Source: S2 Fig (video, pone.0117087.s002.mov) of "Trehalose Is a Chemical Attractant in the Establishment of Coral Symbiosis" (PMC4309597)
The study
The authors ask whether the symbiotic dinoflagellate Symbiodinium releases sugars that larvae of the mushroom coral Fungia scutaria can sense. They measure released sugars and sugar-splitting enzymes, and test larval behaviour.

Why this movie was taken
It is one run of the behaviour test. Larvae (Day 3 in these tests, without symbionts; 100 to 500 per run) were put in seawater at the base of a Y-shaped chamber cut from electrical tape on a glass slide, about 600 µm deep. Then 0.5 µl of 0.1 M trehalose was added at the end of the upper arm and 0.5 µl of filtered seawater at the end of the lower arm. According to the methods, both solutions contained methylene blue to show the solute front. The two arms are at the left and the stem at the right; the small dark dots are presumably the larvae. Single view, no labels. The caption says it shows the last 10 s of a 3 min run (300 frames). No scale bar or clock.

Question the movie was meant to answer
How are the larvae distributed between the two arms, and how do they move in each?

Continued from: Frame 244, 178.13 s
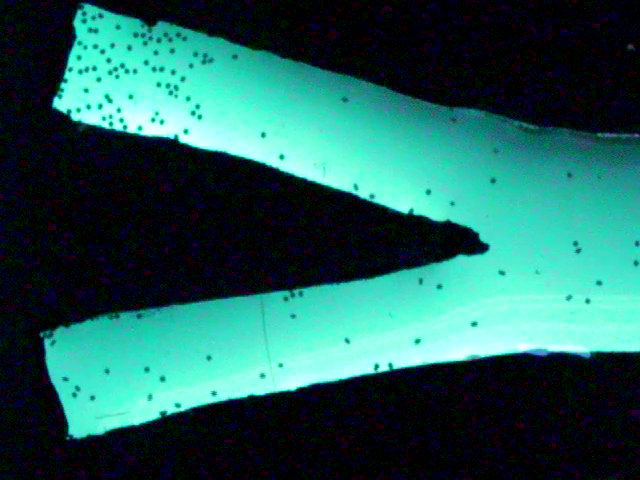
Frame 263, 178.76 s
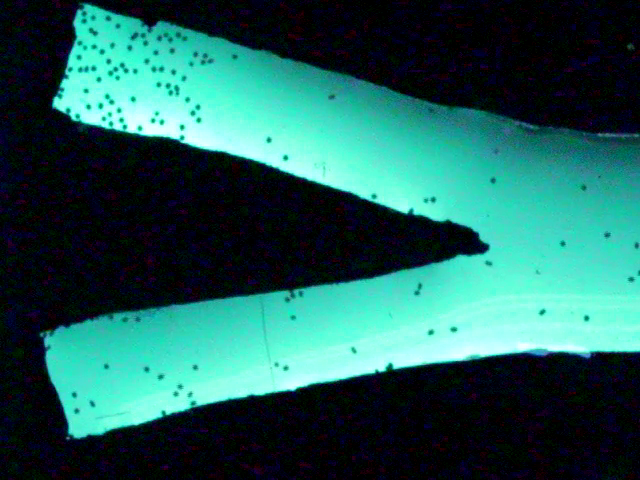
A seawater larva resumes swimming after resting, so rest in this arm can be short. It had glided in and paused for about a second near the tip; as a neighbour swims up beside it, it sets off and covers about three body lengths, while the neighbour glides past and ends almost where it had rested. Contact may have roused it, though a spontaneous change in ciliary beating is equally possible. A third larva swims about six body lengths tipward toward it. Other seawater larvae close by, including the one that swimmers have repeatedly visited, stay at rest. By the end wall, two swimmers pass each other beside one that stays still.

In the trehalose tip nearly all larvae hold position despite neighbours just as close, although the slow swimmer by the outer side still glides about three body lengths tipward past them. Trehalose may therefore prolong rest by making resumption rarer, through sensing or osmotic stress.

In the shaft, three larvae swim tipward: two by about two and four body lengths, the latter along the outer wall, and one near the inner wall by about four. The cluster may thus still gain recruits. At the junction a pair separates in opposite directions and another larva heads into the seawater arm, again without consistent steering toward sugar.

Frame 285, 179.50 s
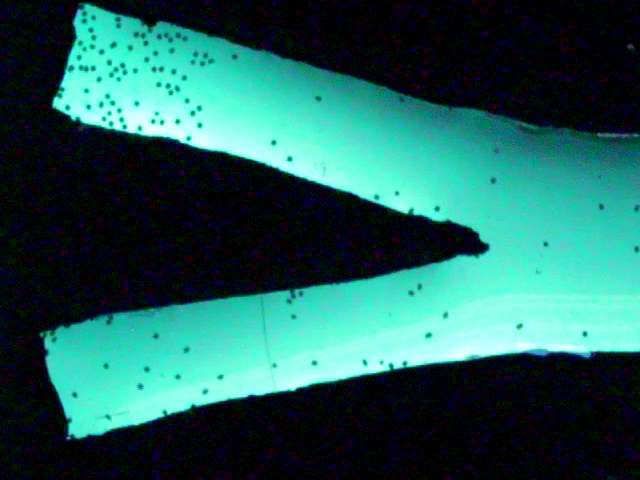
Larvae in the seawater arm disperse again, while those in the trehalose tip stay arrested, so the difference is still whether swimming resumes. In 0.74 s the group near the seawater tip breaks up: individuals swim about six body lengths tipward, forkward and toward the inner wall, two passing each other close by, while one rests in their midst throughout. By the inner wall, one larva leaves for open water, covering about four body lengths, so wall detention there is reversible.

Most trehalose-tip larvae hold position. The slow swimmer on the outer side glides about three body lengths deeper and draws up against a resting larva, ending a passage among arrested animals that lasted several seconds.

In the shaft, three swimmers now move tipward, one along the outer wall by about five body lengths and one splitting from a neighbour near the inner wall by about as much. Recruitment late in the run is therefore likely, but tipward swimming occurs in seawater too, so this does not show attraction. Undirected arrival followed by prolonged suppression of ciliary propulsion still fits best; taste-like sensing and osmotic stress remain unseparated.

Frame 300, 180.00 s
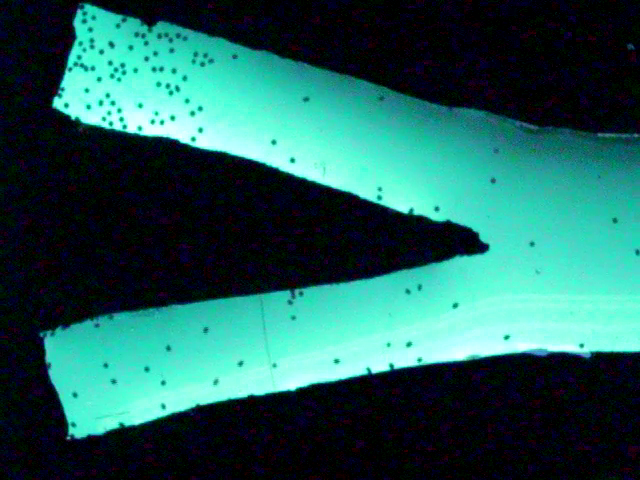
The run ends with trehalose-arm larvae mostly held at the sugar end, while seawater larvae keep mixing. Near the seawater tip, two larvae swim about three and four body lengths forkward as another swims about five tipward, passing two that stay at rest. Nearly all larvae deep in the trehalose tip hold position through the same 0.5 s, and the latest arrival there has stopped beside its neighbour.

More may follow. In the shaft, the outer-wall swimmer continues tipward by three to four body lengths, and another larva approaches at about half that speed. By the inner wall, a third swims about three body lengths tipward and draws up beside a resting larva. Such tipward headings have come and gone, so they do not establish steering.

Undirected arrival followed by suppressed ciliary propulsion remains the best reading. Over these last 10 s several larvae swam into the cluster and stopped after seconds inside it, and one swam out, so it was still growing slowly. How most of it formed is unseen, so earlier attraction is possible. An osmotically matched, non-sensed solute would help separate taste-like sensing from osmotic stress.

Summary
The three-day *Fungia scutaria* planulae lack symbionts and, as known from other work, swim with surface cilia. By 170.00 s they are already unevenly distributed: roughly 70–80 crowd the end of the arm that received trehalose, and about half as many are spread along the seawater arm. Some nine in ten clustered larvae move slower than one body length per second through 180.00 s; in the seawater arm about a third do.

Seawater larvae glide, meet and separate at typically four to five, and up to about ten, body lengths per second. Shaft larvae swim both ways: two leave the cluster's edge early and head forkward until about 176 s, while several head tipward at 178.76–180.00 s. Few cross the fork, in both directions and into both arms.

The cluster is not closed. At least four larvae swim in and stop, near 173.2, 176.7 (edge), 177.2 and 179.6 s, after two to several seconds among arrested neighbours; one swims out from its middle. Net, about eight are gained.

Retention is therefore well supported. The likely sequence is undirected arrival, then ciliary propulsion suppressed over seconds. Coral planulae can stop their cilia: in *Acropora* this follows dimming by about 4–43 s (PMC13245902). In nature, halting near a sugar-leaking alga could help a larva ingest it, but the pathway is a guess, and osmotic stress could also arrest larvae. *Acropora* larvae did not stop at spots of *Symbiodinium* cells (PMC4019531).

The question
The movie answers mostly. It shows the distribution clearly: larvae are concentrated at the trehalose end and scattered in the seawater arm at 170.00, 174.58 and 180.00 s. The movement contrast is also clear: trehalose-tip larvae mostly stay put, whereas seawater larvae mostly swim, as at 170.84, 173.01 and 179.50 s. Resting is not exclusive to sugar, only far more common there.

In the companion run with seawater in both arms, each tip holds only about 15 larvae, so the chamber alone does not produce the cluster; roughly half of those in its upper tip are nearly still, so a closed end detains some without sugar.

It does not show how most of the cluster formed, because the first 170 s are missing; early attraction remains possible. It cannot separate sugar sensing from osmotic effects, and it is one run without swapped arms or a visible dye front.

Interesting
1. Larvae rest without trehalose. A small group by the inner seawater wall changes little from 170.00 to 180.00 s, and one larva near that tip stays put throughout, yet another that paused for about a second sets off by 178.76 s as a neighbour swims up. Resumption looks much rarer at the sugar end. Trehalose may tune an existing rest–swim switch. Moderately sure; track individuals across doses with an osmotically matched, non-sensed solute, and film the cilia.

2. The cluster reaches some 25 body lengths from the end. At 0.1–0.2 mm per larva (PMC6200823), that is over 2 mm and exceeds expected diffusion. Injection, sinking of a denser solution or ciliary stirring may spread the sugar; alternatively, arrest may lag exposure, as the delayed stops suggest, or larvae may stop beyond it. Tentative; image a fluorescent tracer, with and without larvae.

3. One seawater pair travels together from about 175.9 to 177.7 s, never more than two body lengths apart, finally swinging round each other before separating. Ciliary flows or mucus might couple them. The shared travel is clear, the cause speculative; use high-speed imaging with tracer beads, and compare how long pairs last with chance encounters.

